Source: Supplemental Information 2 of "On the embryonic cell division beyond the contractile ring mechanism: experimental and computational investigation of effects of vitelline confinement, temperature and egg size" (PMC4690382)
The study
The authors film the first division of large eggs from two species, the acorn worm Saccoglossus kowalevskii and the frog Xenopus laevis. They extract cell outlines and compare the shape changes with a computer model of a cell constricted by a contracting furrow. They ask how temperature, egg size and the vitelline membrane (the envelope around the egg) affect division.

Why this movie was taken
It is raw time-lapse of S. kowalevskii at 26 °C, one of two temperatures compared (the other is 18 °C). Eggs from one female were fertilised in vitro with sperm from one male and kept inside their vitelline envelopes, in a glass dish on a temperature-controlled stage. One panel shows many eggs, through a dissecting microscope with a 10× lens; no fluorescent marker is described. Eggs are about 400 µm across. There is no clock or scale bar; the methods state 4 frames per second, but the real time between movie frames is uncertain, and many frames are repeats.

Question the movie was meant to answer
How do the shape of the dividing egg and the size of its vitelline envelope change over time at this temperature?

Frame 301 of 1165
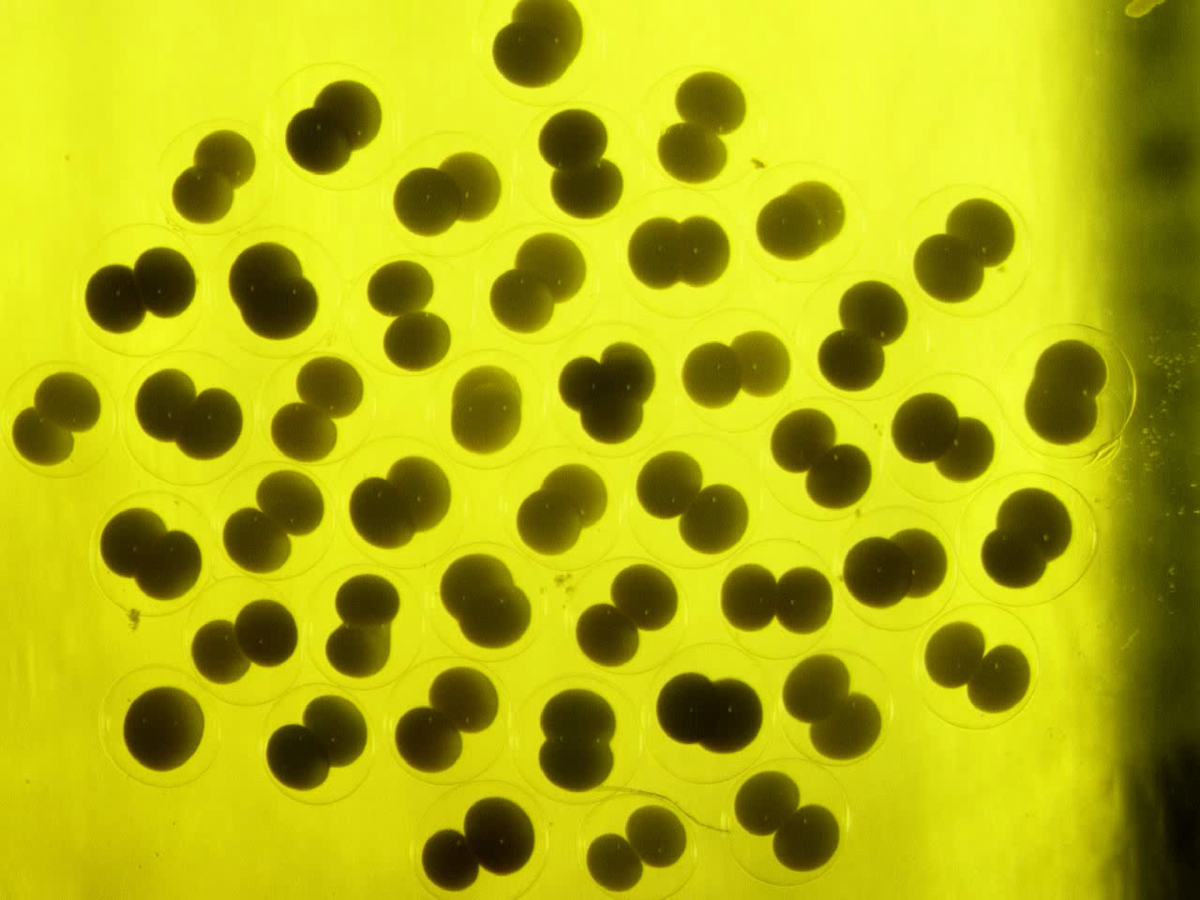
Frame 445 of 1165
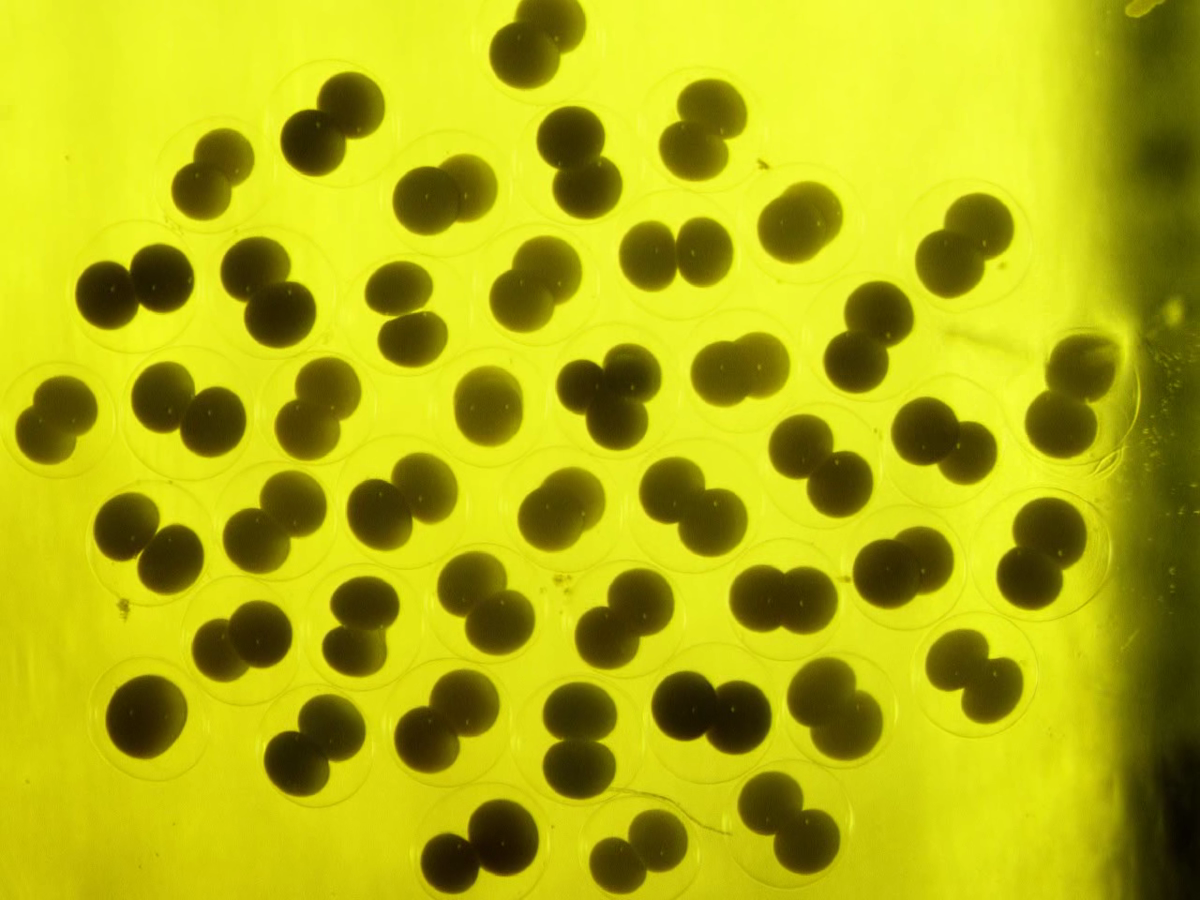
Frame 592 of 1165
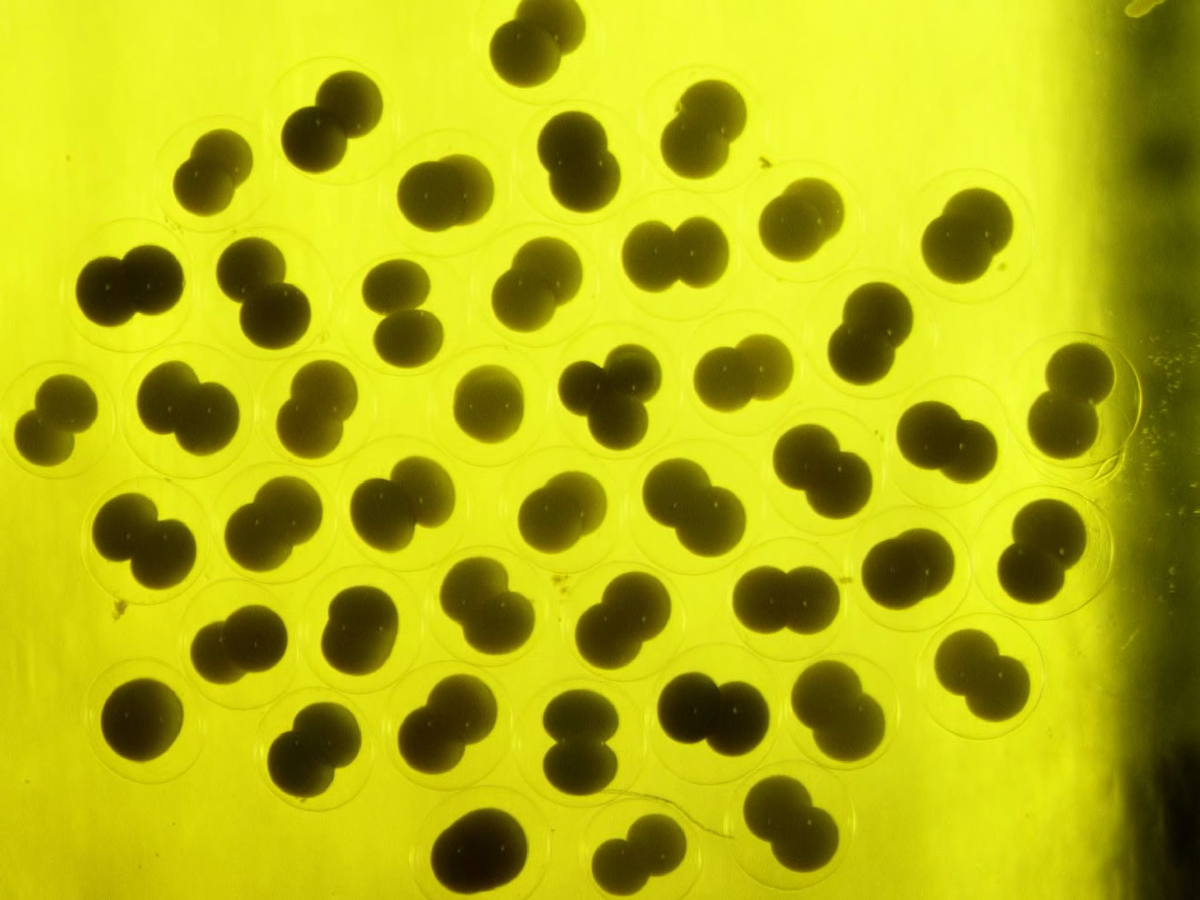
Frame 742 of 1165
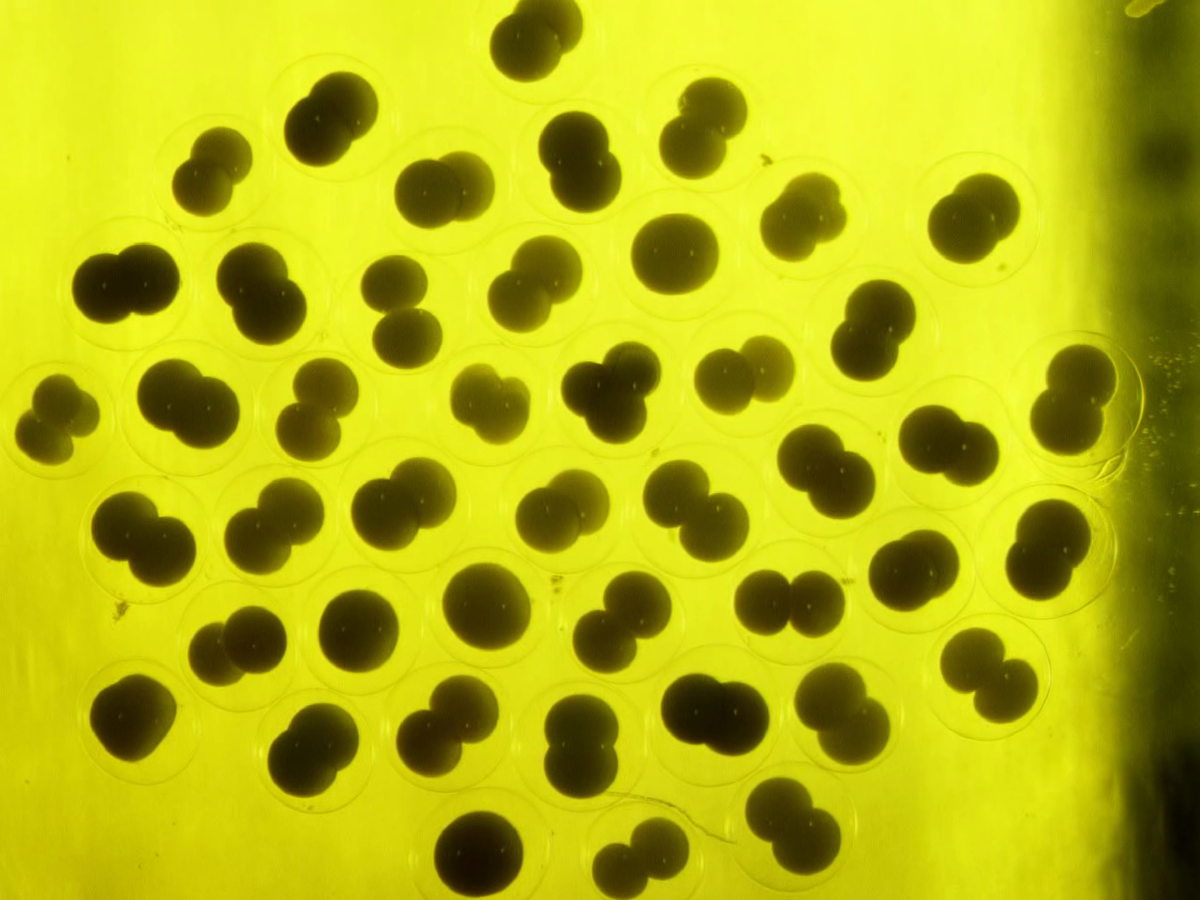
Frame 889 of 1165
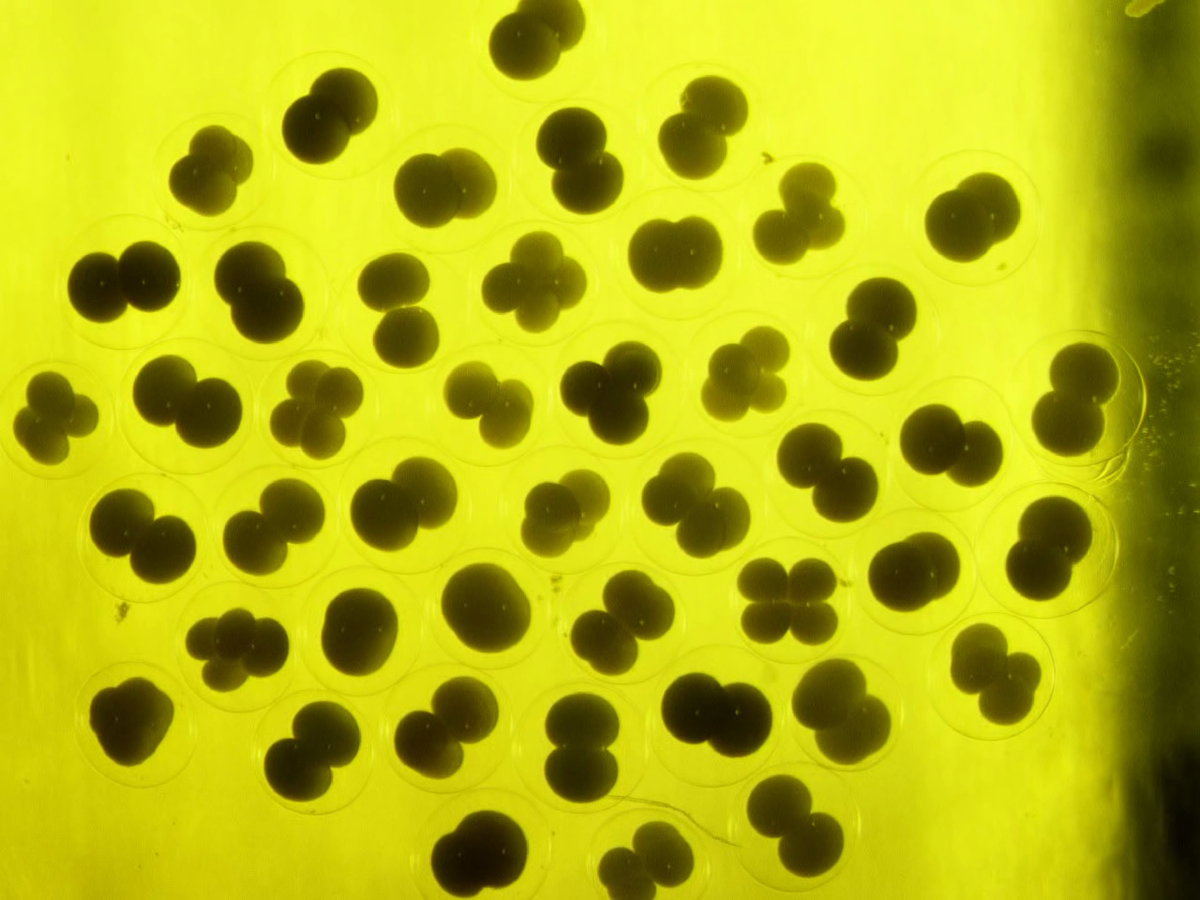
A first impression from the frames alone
One egg cleaves into three lobes at once, and the lobes later divide into about six. Three lobes appear together by frames 267-300, persist through the interphase-like period, and become a rosette of about six around 1031-1065. All three products thus seem able to furrow again, close to the time of neighbouring dark eggs. Polyspermy with a multipolar spindle is the usual explanation in other embryos, but no spindle or nucleus is visible here. The embryo could show whether an abnormal centrosome number alters cycle timing.

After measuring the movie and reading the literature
One acorn worm egg splits three ways
One of 45 acorn worm eggs split into three cells instead of two at its first visible division, and those cells began dividing again within the normal range of its neighbours; an egg entered by two sperm could do this, but sperm number was not tested.

What caused the three-way split cannot be tested here: no nucleus, aster or sperm is visible, and no staining or sperm-dose series exists. What happened can be seen.

One of 45 tracked eggs at 26 °C, an opaque one near the centre, is a sphere until about frame 167. Notches appear at its upper and lower left edges between 191 and 221, and a third deepens on the right by 267-301. By 333-367 it has three similar, not identical, lobes. They persist through the following interphase, and all three begin to furrow again at about 1001-1049, giving a rosette of about six. The contour resolves only five notches because lobes overlap. It is not a video fault: splices affect every egg and the shape lasts hundreds of frames.

Does an abnormal division upset the cycle? The interval from the first notch to the next extra one was 824 movie frames. Nineteen siblings gave 704-856, median 792, and four were as long or longer. Of seven siblings starting at nearly the same time, six gave 744-856 and one, scored by eye, was short. The target thus lies about 0.9 SD above the mean. Silhouette solidity, a poorer timer, also placed it on the slow side. A delay below about 90 frames would be missed, so the result is no detectable change, not proof of none.

At 18 °C three of roughly 70 eggs formed more than two lobes at first cleavage, one of them five or six. One three-lobed egg there divided again slightly early by eye, the opposite lean. Variable lobe number after in vitro insemination fits extra sperm bringing extra poles. I put multipolar cleavage at about 85% and dispermy as its cause at about 65%. Against dispermy alone, four neighbours lost a furrow and later formed several lobes together, so extra poles can probably arise otherwise. The target, though, furrowed in step with first-dividing siblings. A fused double egg is unlikely at 1.11 times the median area.

The source paper prints this embryo in Figure 2A, three-lobed and uncoloured among segmented eggs; non-symmetric dividers were excluded, and no passage found discusses it. Figures 4, 6 and 8-10 were not opened. The nearest paper opened, PMC9528162, documents multipolar first division driven by polyspermy in cattle. What remains new is the species and one embryo's timing, with no hemichordate report found in a limited search. This is a real example of a known abnormality.

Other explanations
(1) Extra poles without extra sperm (meiotic or centrosome error, retained polar body, or a division missed before filming), about 20%. For: four siblings that round up after a failed furrow (solidity back to about 0.98) later form several lobes at once. Against a missed division: the target is round at frame 1 and first furrows in step with siblings making their first visible division; a meiotic or centrosome error is not excluded. (2) Normal two-way division with an overlapping lobe, or a fast two-then-three sequence, about 5%. Against: three outlines grow from one sphere; notches start tens of frames apart while the next division is about 800 frames later. The depth of the third furrow under the overlap cannot be seen. (3) Fused double egg, about 2%. Against: area only 1.11 times the median, where a two-volume sphere needs about 1.59. (4) One lobe without a nucleus, about 5%. Against: all three lobes furrow again, although furrowing does not prove chromosomes. (5) Video artefact, under 1%: it persists for hundreds of frames and is also in the published Figure 2A. Percentages are judgements.

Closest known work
Nearest opened: PMC9528162. Bovine zygotes made in vitro divide at once into three or four cells; polyspermy is named the main driver, with tripolar or extra paternal spindles. Same: three cells at first division after in vitro fertilisation. Differs: mammal, genotyped, and some cells anuclear. PMC7016604 (opened): induced polyspermy in sea urchin eggs; the passages returned did not describe three-way cleavage. PMC4081662 (opened at keywords): S. kowalevskii development from blastula on; nothing returned on abnormal first cleavage. PMC7876547, PMC5011938, PMC7290841: listings only, not opened (Xenopus polyspermy block; sea urchin centrosome duplication; spindle checkpoint in early embryos). From memory, not checked: Boveri's dispermic sea urchin eggs. What is left as new: only the species and a within-movie timing of one embryo. No hemichordate report was found, in a limited search of titles and abstracts of open papers.

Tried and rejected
First crop missed the embryo. Solidity as a timer of second cleavage was rejected because flattening and re-separation of two-celled embryos confound it; it gave 237 and 1089 for the target (852 frames), against scattered sibling values, most of them shorter, which leans against "no delay". A first contour script returned no output. Watershed lobe areas worked only at some frames. Automated segmentation at 18 °C merged touching eggs (72 regions, one of 23,908 px), so that denominator is approximate and its timings are by eye. Altered cycle timing was looked for and not found. Large egg size (largest of 45) is one egg and within 1.5 SD. An earlier draft compared only near-simultaneous siblings with late second divisions; that selection was dropped and all seven are now given.

